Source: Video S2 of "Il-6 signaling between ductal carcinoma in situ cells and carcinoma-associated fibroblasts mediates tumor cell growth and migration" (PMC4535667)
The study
The authors grow human breast ductal carcinoma in situ (DCIS) cells in a 3D matrix culture ("MAME": cells seeded on solidified Cultrex under a 2% Cultrex overlay), alone or with human carcinoma-associated fibroblasts (CAFs), and test what signalling by the cytokine IL-6 does to the tumour cells.

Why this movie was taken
It is live imaging of the co-culture, to look at how the two cell types behave together. Unlabeled MCF10.DCIS cells, which form multicellular spheroids, are grown with CAF40TKi fibroblasts. The caption says day 5 of an 8-day culture; a related figure legend says between days 3 and 4. Single panel, grey transmitted-light view, no fluorescence colour visible in the frames supplied; taken on a Perkin Elmer UltraVIEW ERS confocal microscope. The caption says a computer cursor outlines one CAF (a single cell) and five tumour spheroids, and that two CAFs are in the field. Many frames are repeats. Frame interval, total duration and scale are not given.

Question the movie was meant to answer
How do the spheroids and the fibroblasts each behave over time, and how, if at all, do they interact?

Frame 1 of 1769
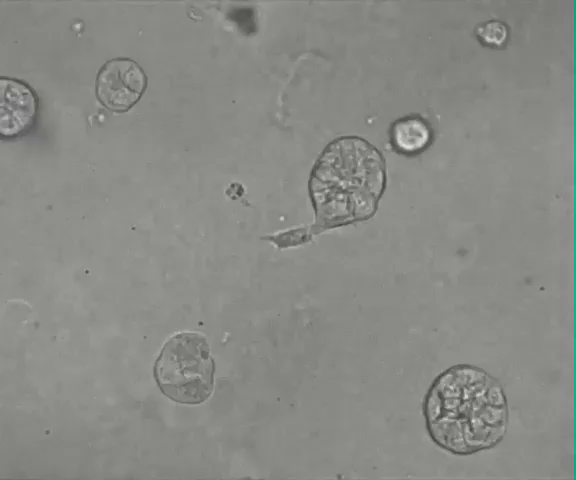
Two cell types share a laminin-rich basement-membrane gel here: DCIS tumour cells, which cling to each other through epithelial junctions and multiply into spheroids, and carcinoma-associated fibroblasts, which live singly, pull on matrix through actomyosin and integrins, and migrate. CAFs are known to secrete IL-6, which can drive tumour-cell proliferation and migration through STAT3; because the signal diffuses, fibroblasts could act at a distance as well as by touch. The movie asks what each partner does and whether they meet.

At the start, the tumour cells are already organised into separate multicellular spheroids, with cell borders visible inside and mostly smooth, rounded outlines, as expected when cell–cell cohesion and surface tension dominate. None sends invasive strands into the gel. The smaller ones probably grew from fewer founder cells or divided less.

One spindle-shaped cell, a CAF judging by its shape since nothing is labelled, already touches the central spheroid, with one process along its lower edge and a tapered tip pointing away. The spheroid is drawn to a corner at that contact, which suggests the fibroblast is pulling on it, although a process lying flat against the spheroid would look similar. A single frame cannot show whether the CAF is arriving, leaving or anchored, and I cannot confidently identify the second CAF yet.

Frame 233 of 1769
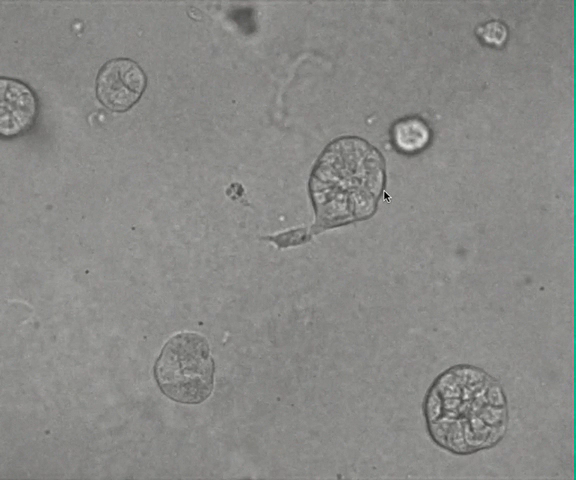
Neither the tumour cells nor the fibroblast visibly moves or changes shape over this interval. The CAF keeps the same body, tapered tip and contact with the central spheroid, and the cell borders inside the spheroids stay in place. Because many frames in this movie are repeats, this is most likely a single time point held for annotation, so it should not be read as evidence that the CAF is firmly anchored or that the spheroids are dormant.

The interval does settle identity: the authors' cursor goes around the spindle-shaped cell, which supports calling it the CAF they outline, and then reaches the edge of the central spheroid, one of the tumour structures. The fibroblast and the carcinoma cells are therefore closely apposed from the start of the recording. Whether that contact carries pulling force, adhesion or only proximity still needs real elapsed time to judge.

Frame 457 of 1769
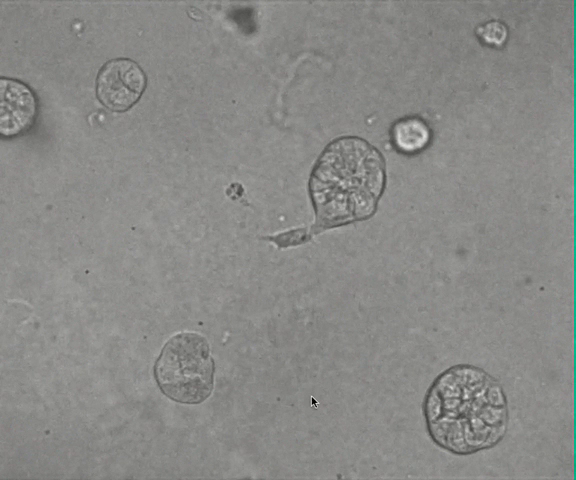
Neither the tumour cells nor the CAF visibly changes: the fibroblast keeps its tapered tip and its contact with the central spheroid, and the borders between cells inside each spheroid stay where they were. Even the fine edge of the CAF, which a living fibroblast would normally remodel by actin-driven protrusion, is the same throughout, so this is most likely still the held opening image and says nothing about motility, growth or the stability of the contact.

The authors' cursor passes over the central spheroid and then the two large structures lower in the field, and moves on near those on the far side, which supports reading these as separate DCIS spheroids. Only the central one is touched by a visible CAF, so the others, in the same gel and medium, could serve as an internal comparison for contact effects. They would not be free of CAF influence, since secreted IL-6 could reach them too.

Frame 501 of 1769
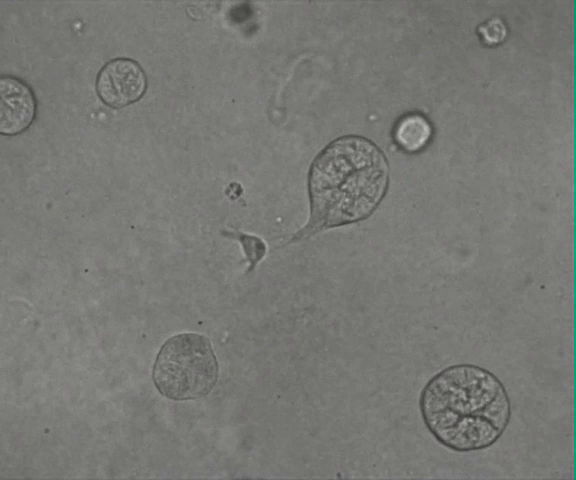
The held image gives way to real elapsed time, and the CAF proves motile: its body moves off the central spheroid and changes from a spindle to a triangle, with two processes pointing away. That shape suggests actin-driven protrusion at a front facing away, with the rear retracting. A granular wedge broadens on the spheroid while the CAF is still in contact; only then does the gap open, fine strands bridge it, and the wedge draws out into a long taper toward the CAF, turning the spheroid into a teardrop.

The strands could be retraction fibres under tension, pulled matrix, or protrusions from the spheroid side. Because the wedge starts before the CAF leaves and stays with the spheroid, the process I assigned to this CAF along its lower edge probably belongs to a tumour cell or to the second CAF, which would be hard to distinguish unlabelled.

In the untouched spheroids, cell borders rearrange and the lower ones become rounder, without any strands. Cohesive tumour cells are therefore mobile within spheroids, by neighbour exchange or whole-spheroid rotation, while the elongation is confined to the CAF-facing side.

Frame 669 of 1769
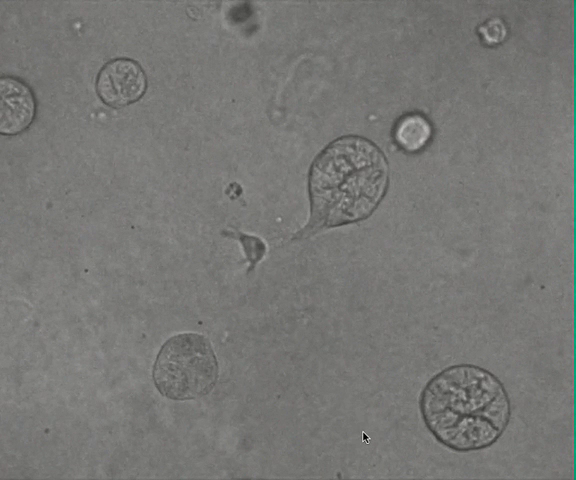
Neither the CAF nor the tumour cells visibly change. The fibroblast's two processes, the fine strands behind it and the spheroid's taper all keep the same form, as do the cell borders inside the spheroids. Since thin protrusions and strands under tension normally remodel quickly, this is most likely another single time point held for annotation. It therefore cannot show that the CAF has stopped migrating or that the bridge to the spheroid is stable.

The hold does help with identity: the authors' cursor passes around the triangular cell, past both processes and back over its body, without taking in the taper. That supports treating this cell as the whole of the outlined CAF, now separated from the spheroid except for the faint strands. The taper then belongs either to tumour cells drawn out toward the fibroblast or to the second CAF lying against the spheroid; without labels, the choice stays open until one of them moves independently.

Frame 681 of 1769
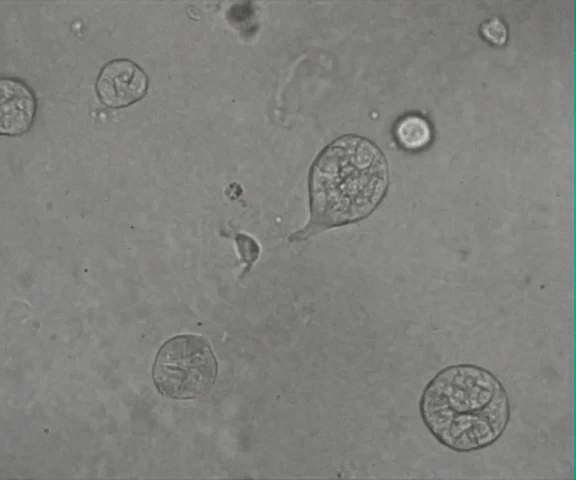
After the hold, the CAF is still remodelling its protrusions with little net travel. Its upper process shortens to a faint remnant, its lower one lengthens, and its body narrows and shifts slightly farther from the central spheroid. This swap probably reflects one actin-driven front losing adhesion as another takes over, so the cell may be turning.

The taper on the spheroid changes independently: its fine point becomes a thicker, blunt tip, still aimed at the CAF, with faint strands between them. Passive pulling by a departing fibroblast should draw it thinner, so this favours a motile cell at the tip, either a tumour cell or the second CAF. Slackening after lost tension could also blunt it.

Inside the spheroids, cell borders rearrange again, most clearly in the two lower ones, while outlines and sizes hold. The tumour cells thus keep moving without spreading outward, although a small focus change may exaggerate the new clefts.

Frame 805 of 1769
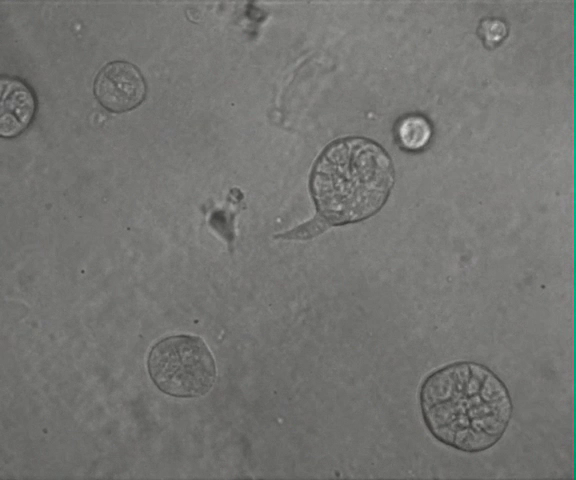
A single motile cell is now working its way off the central spheroid, and the spheroid rounds up behind it. The taper lengthens toward the CAF while faint strands still link them, with one brief shortening; after another annotation hold, in which the cursor points at it, it is a granular spindle with its own outline, and the spheroid's border runs almost unbroken across its base. It holds its full length once the strands are no longer visible, so it is probably gripping the matrix at its own tip rather than being drawn out by the CAF. The teardrop I read as a spheroid being drawn out therefore looks more like this cell leaving the surface.

Its spindle form and the spheroid's recovery favour the second CAF, but an invading tumour cell remains possible without labels.

The outlined CAF shifts slightly farther away and broadens, so the spindle is following without closing on it. Tumour cells in the other spheroids rearrange but stay contained, again without strands.

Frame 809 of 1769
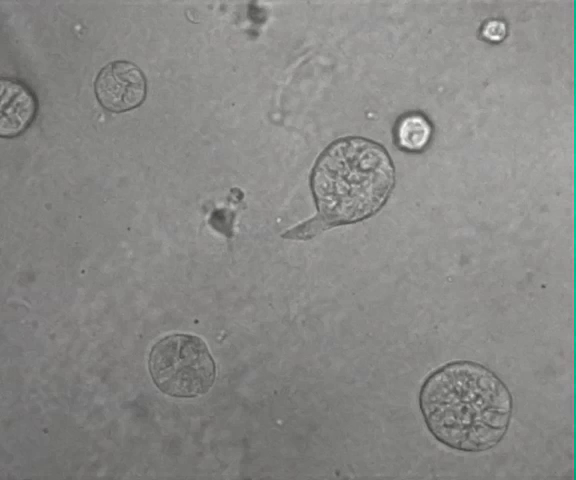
The spindle cell leaving the central spheroid pauses and pulls back a little: its tip retreats toward the spheroid and its body stays attached by a narrower neck. Protrusion and retraction often alternate in a migrating cell that has not released its rear, so its exit is not a steady pull. The spheroid's lower corner also runs smoothly into the neck again, which weakens my earlier reading that the spheroid was rounding up and closing behind it. Adhesion to the tumour cells probably still holds the spindle; it could be the second CAF or a tumour cell.

The outlined CAF stays in place while its lower process shortens, so it too is retracting rather than advancing, and the two cells get no closer.

In all the larger spheroids, the tumour cells' borders are rearranged while the outlines barely change, including those no visible fibroblast touches. This internal motility therefore does not need CAF contact, although secreted factors could still contribute, and refocusing may exaggerate it.

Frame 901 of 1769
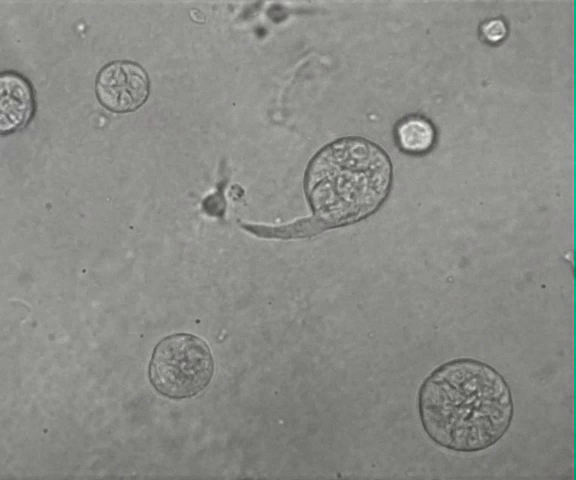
The spindle cell at the central spheroid collapses and then extends again, this time nearly reaching the outlined CAF. It first shows a single oval, nucleus-like outline; its tip then rounds into a ball on a short stalk, in which that outline is lost, held for annotation with the cursor beside it. It re-spreads unevenly into a long, curved spindle, longer than before, with a darker front and a paler granular base. Mitotic rounding followed by two daughters would fit this sequence, although no chromosomes or cleavage are visible. Losing adhesion at the front, then repolymerising actin into a new protrusion from an anchored rear, remains an alternative.

The CAF barely moves, regrowing its upper process, so the spindle's extension does most of the closing, which updates my earlier view that it was not gaining on the CAF. Attraction by CAF factors or along strained matrix is possible, but chance is not excluded. The broad base still merges with the spheroid, leaving open whether this is the second CAF or a tumour cell.

The largest spheroid, which no visible CAF touches, turns steadily inside its smooth outline by roughly 4° per frame outside the hold. The central spheroid turns the opposite way while the spindle stays at the same corner, so the tumour cells slide past it. Opposite senses rule out a moving stage.

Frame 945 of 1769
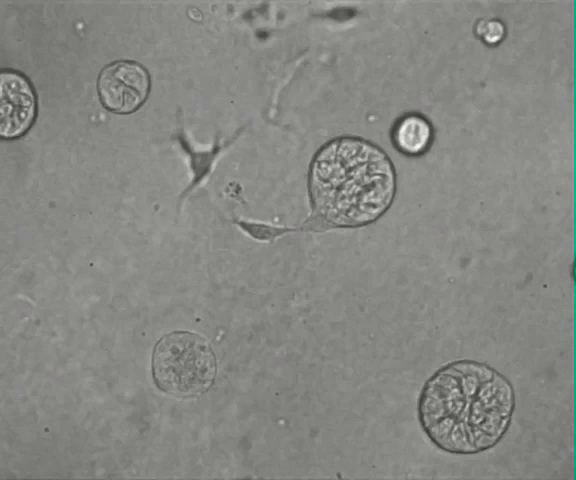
The spindle at the central spheroid resolves into two units as its connection thins: a compact front cell and a conical base still on the spheroid. They briefly part at blunt facing ends, then rejoin by a narrow bridge that ends as a thin thread. Two cells in tandem now seem likelier than one. They could be daughters of the cell that rounded up earlier, though chromosomes were never visible, or a leader and follower; one cell with a stretched rear is still possible.

The outlined CAF moves away just after the spindle nearly reached it, extending into a Y with two upper processes and one lower. The front cell does not follow, so attraction between them gains no support.

A dark spindle-shaped cell also migrates along the upper edge of the field. It could be the second CAF, making a tumour origin for the spindle more plausible, but not proven.

The central spheroid rounds up. The largest, untouched spheroid keeps turning in the same sense, still at about 4° per frame, so its cells are moving together and not only swapping places; the other spheroids rearrange without strands.

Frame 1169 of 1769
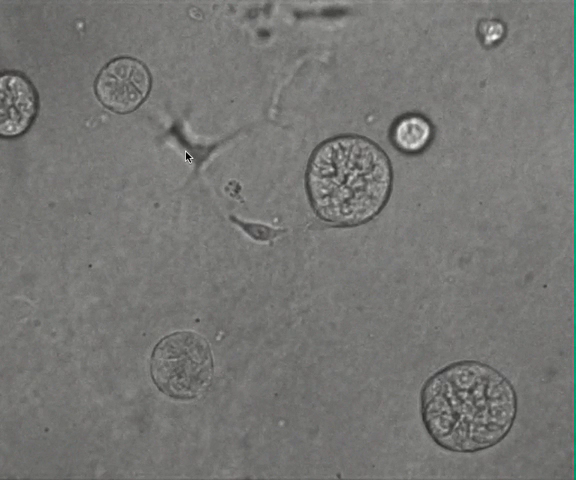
The front cell comes almost free of the central spheroid. The bridge behind it thins until only a faint trace remains in the gap and its rear shortens, while its leading tip barely advances, so this looks like rear release more than a forward lunge. The conical base collapses to a thin wedge along the spheroid's edge. It could be a follower cell drawn back by cohesion with its neighbours, or a tail recoiling once tension was lost. The front cell could still be a tumour cell or the second CAF.

The outlined CAF spreads between several directions: its body shifts toward the small spheroid on the far side from the central one, and an upper process reaches toward that spheroid without clear contact. Another process stretches the opposite way, and the lower one thins. It may be probing the matrix, though directed attraction is unproven.

All these changes come early; the rest appears to be an annotation hold, with the cursor tracing the CAF and visiting that small spheroid, so neither the later stillness nor the apparent length of the gap is evidence of lasting arrest or separation.

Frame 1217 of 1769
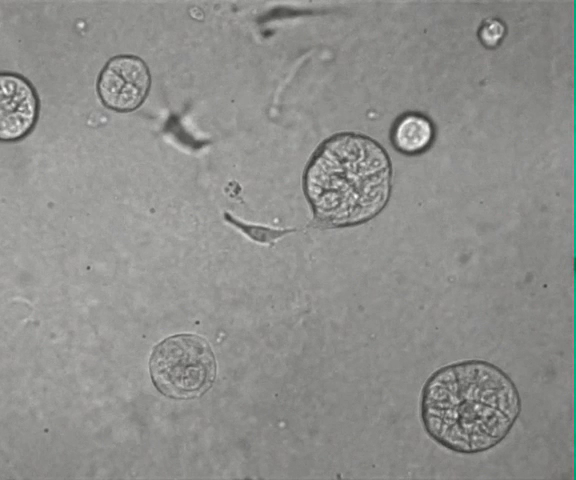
The front cell's link to the central spheroid shows again as soon as the annotation hold ends, so the gap lasted only a moment of real time. The cell stretches at both ends: its leading process lengthens away from the spheroid, while a thin rear process reaches back almost to it. The spheroid answers on the same side, as its smooth lower edge is drawn into a corner with a granular wedge pointing at that process. Residual adhesions or strands under renewed actomyosin tension could do this, as could tumour cells protruding toward the front cell; its own identity remains open.

The outlined CAF does the opposite and contracts. It loses the long process toward the central side and the lower one, becoming a compact rod with short processes near the small spheroid, still without clear contact. A focus and illumination change may hide its thinnest extensions.

The spindle cell at the upper edge lengthens and comes further into view, consistent with a second fibroblast. The untouched spheroids rearrange internally but stay rounded and free of strands.

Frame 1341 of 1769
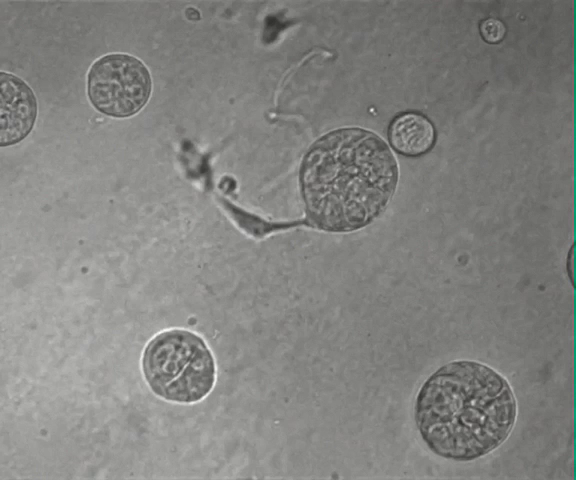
The outlined CAF reverses direction and rejoins the central group, so its earlier departure was only an excursion. It lets go of the area beside the small spheroid, elongates quickly toward the front cell, and sends a long process that meets or overlaps the cell's tip. That first meeting breaks: the front cell's tip pulls back and a gap opens, then closes again as the two line up. The CAF's body later shortens and shifts toward the contact, consistent with actin-driven extension followed by actomyosin contraction. Attraction by the front cell or guidance along matrix strained earlier could explain the return, and it reopens the possibility I had played down.

The front cell's body stays put, and its rear process becomes a thicker, continuous link to the spheroid while the spheroid's wedge recedes. CAF, front cell and tumour spheroid now form a chain, though overlap in depth could mimic junctions, and the front cell's identity remains unresolved.

The spindle at the upper edge contracts into a compact, branched form. The largest spheroid goes on turning in the same sense, more slowly and less clearly toward the end, without strands. Before the late refocusing, the central spheroid and the small spheroid the CAF left each widen gradually by nearly a tenth, so tumour growth is likely; the jump at the refocus is not reliable.

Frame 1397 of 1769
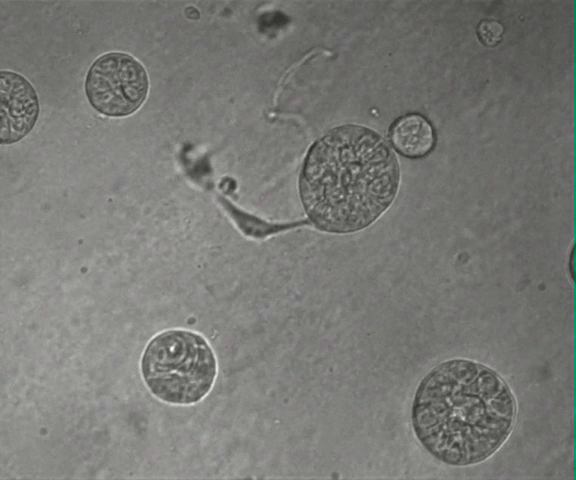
The chain of CAF, front cell and central spheroid holds while the tumour cells keep moving within their spheroids. The front cell stays bent in the same place, with its rear process continuous to the spheroid's lower corner, so this link now outlasts the earlier, repeatedly broken ones. The CAF makes no net move and loses fine processes, its body becoming more compact. It is blurred while the front cell is sharp, so they probably lie at different depths, and the apparent contact may be overlap.

The untouched spheroids change most. In one, the long cleft is replaced by a differently oriented one, then by nested curved borders, consistent with neighbour exchange or tumbling out of the image plane. The largest, no longer turning steadily in the plane, briefly becomes lobed, then rounds up, with borders converging on a bright centre. That could be a rosette around a small lumen, but a shifted focal plane would look similar. Cohesion still contains this motility, without invasive strands.

The cell at the upper edge rounds further. The final stillness is probably another hold.

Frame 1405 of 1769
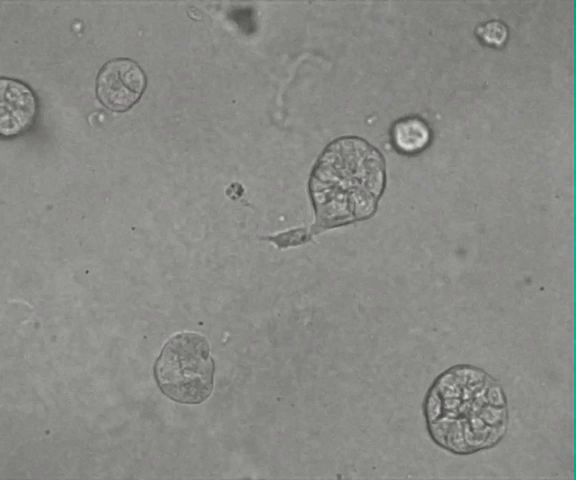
The biology has not run backwards here: the movie has almost certainly been rewound to its beginning. Within a few frames the chain of CAF, front cell and spheroid disappears, and one tapered CAF again touches a cornered central spheroid, as in the opening view. All the spheroids shrink together while their positions barely change, which rules out a zoom and is far too coordinated for cell loss.

Read forward, this comparison shows tumour growth, but unequal between spheroids: the central one and the small one the CAF visited end nearly a fifth wider, the largest roughly 15% wider, and the lower indented one, which became round, only about a tenth wider, most of that at the late refocusing. Proliferation is the likeliest cause, with swelling, lumen expansion or focus possible contributors. The central spheroid also came to abut its small neighbour across a former gap. Spheroids without visible CAF contact grew too, so growth did not require touch; whether CAF-secreted IL-6 helped cannot be judged without comparing growth in a CAF-free culture.

A dark body already lies at the upper edge, so the probable second CAF may have been there from the start.

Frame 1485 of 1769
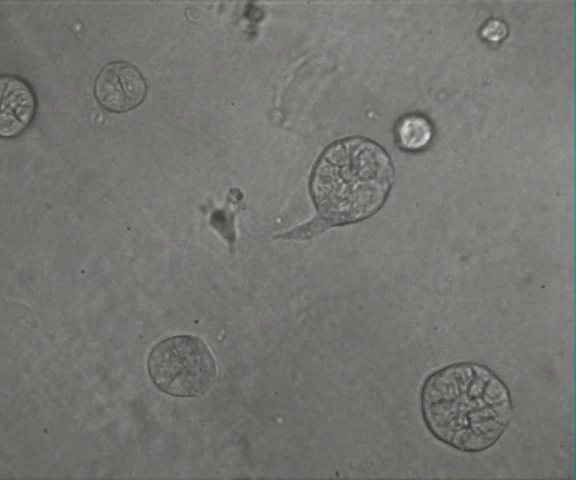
The same departure of the CAF is replayed, now without the long annotation holds, so it confirms the order of events but is not a second, independent event. The fibroblast first forks its outer end while still touching the central spheroid. It then detaches quickly as a triangular cell, and afterwards mostly remodels in place, ending with a process at or over a small granular body, probably cell debris.

The granular wedge on the spheroid again broadens before the CAF lets go, so the spindle cell was probably starting to protrude on its own. It keeps its extended shape once the strands have faded, which also argues against passive pull.

The indented lower spheroid rounds up early, widening as it shortens while its overall size stays the same. Cortical tension and cohesion explain that better than growth. The largest spheroid's contents turn mostly in one sense inside its smooth outline, while the central one drifts the other way; the untouched spheroids send out no strands.

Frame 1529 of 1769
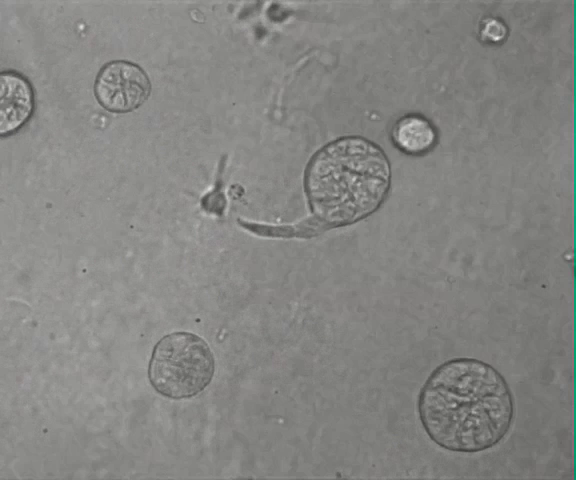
The replayed footage now shows the collapse and regrowth of the protruding cell without annotation holds. Its tip shortens and rounds into a smooth ball still joined to the central spheroid, and the oval nucleus-like outline seen beforehand disappears. After a short rounded phase it shoots out quickly as a curved spindle, longer than before, ending just short of the outlined CAF. Loss of front adhesion followed by fresh actin-driven protrusion from an anchored rear fits this sequence. Mitotic rounding fits too, and better explains why the spindle now has a darker front and a granular base, which could be two cells in tandem, but no division is visible.

The CAF stays put and compact throughout the collapse, and starts to raise a thin process while the other cell is still a ball, before the spindle arrives. No strands join them, so pulling by the CAF is unlikely to drive the regrowth, though diffusible or matrix cues could orient it. The granular body stays behind as this process grows past it, supporting debris.

At the upper edge a dark cell begins to separate from blurred lobes and puts out a process, probably the second CAF. The largest spheroid turns steadily one way and the central one the other, both inside smooth outlines.

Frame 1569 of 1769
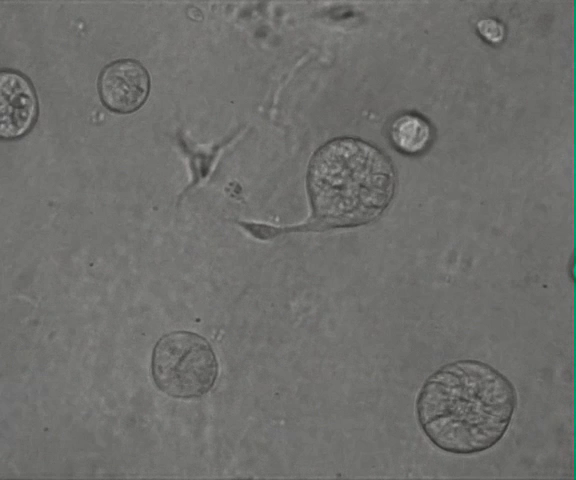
The replay again shows the protruding structure behaving as two units, most likely two cells in tandem. Its waist narrows, nearly parts between blunt ends, thickens again, and finally draws out into a thin, nearly straight thread. The front cell's tip stays almost in place while its body compacts and the conical base flattens toward the spheroid. A gripping front with tension along the link fits this better than forward migration; cohesion among the tumour cells may pull the base back. The front cell's identity remains open.

The CAF leaves gradually, elongating before it adds a lower process and a second upper one to become multipolar. Repulsion by the arriving cell is possible, but no contact is visible and ordinary probing would look the same.

At the upper edge, the dark cell moves away as a spindle while the blurred lobes stay behind, so the lobes are probably not part of it. The largest spheroid's borders keep turning together in the same sense, through very roughly half a revolution, without strands; this is coherent rotation within a stationary outline.

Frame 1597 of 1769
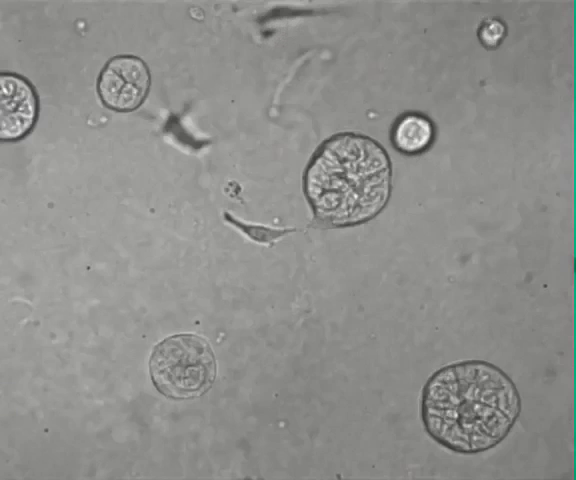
The outlined CAF goes from probing several directions to being polarised toward the small spheroid beyond it. It first leans its body that way, thins its lower process, and then loses it along with the one facing the central group, ending as a compact rod. Actomyosin contraction toward the best-gripped side fits this order; attraction by that spheroid is possible, since a faint process points at it, but contact is not clear.

The front cell extends its tip slightly while its body stays put. Its rear thread to the central spheroid repeatedly fades and reappears, so thin residual adhesions may have persisted through each apparent break. The granular wedge stays with the spheroid, supporting two units.

At the upper edge, the dark spindle reverses and elongates back over the blurred lobes, as a motile second CAF could. Tumour cells in untouched spheroids keep rearranging inside smooth outlines, although brighter, refocused imaging at the end sharpens their borders.

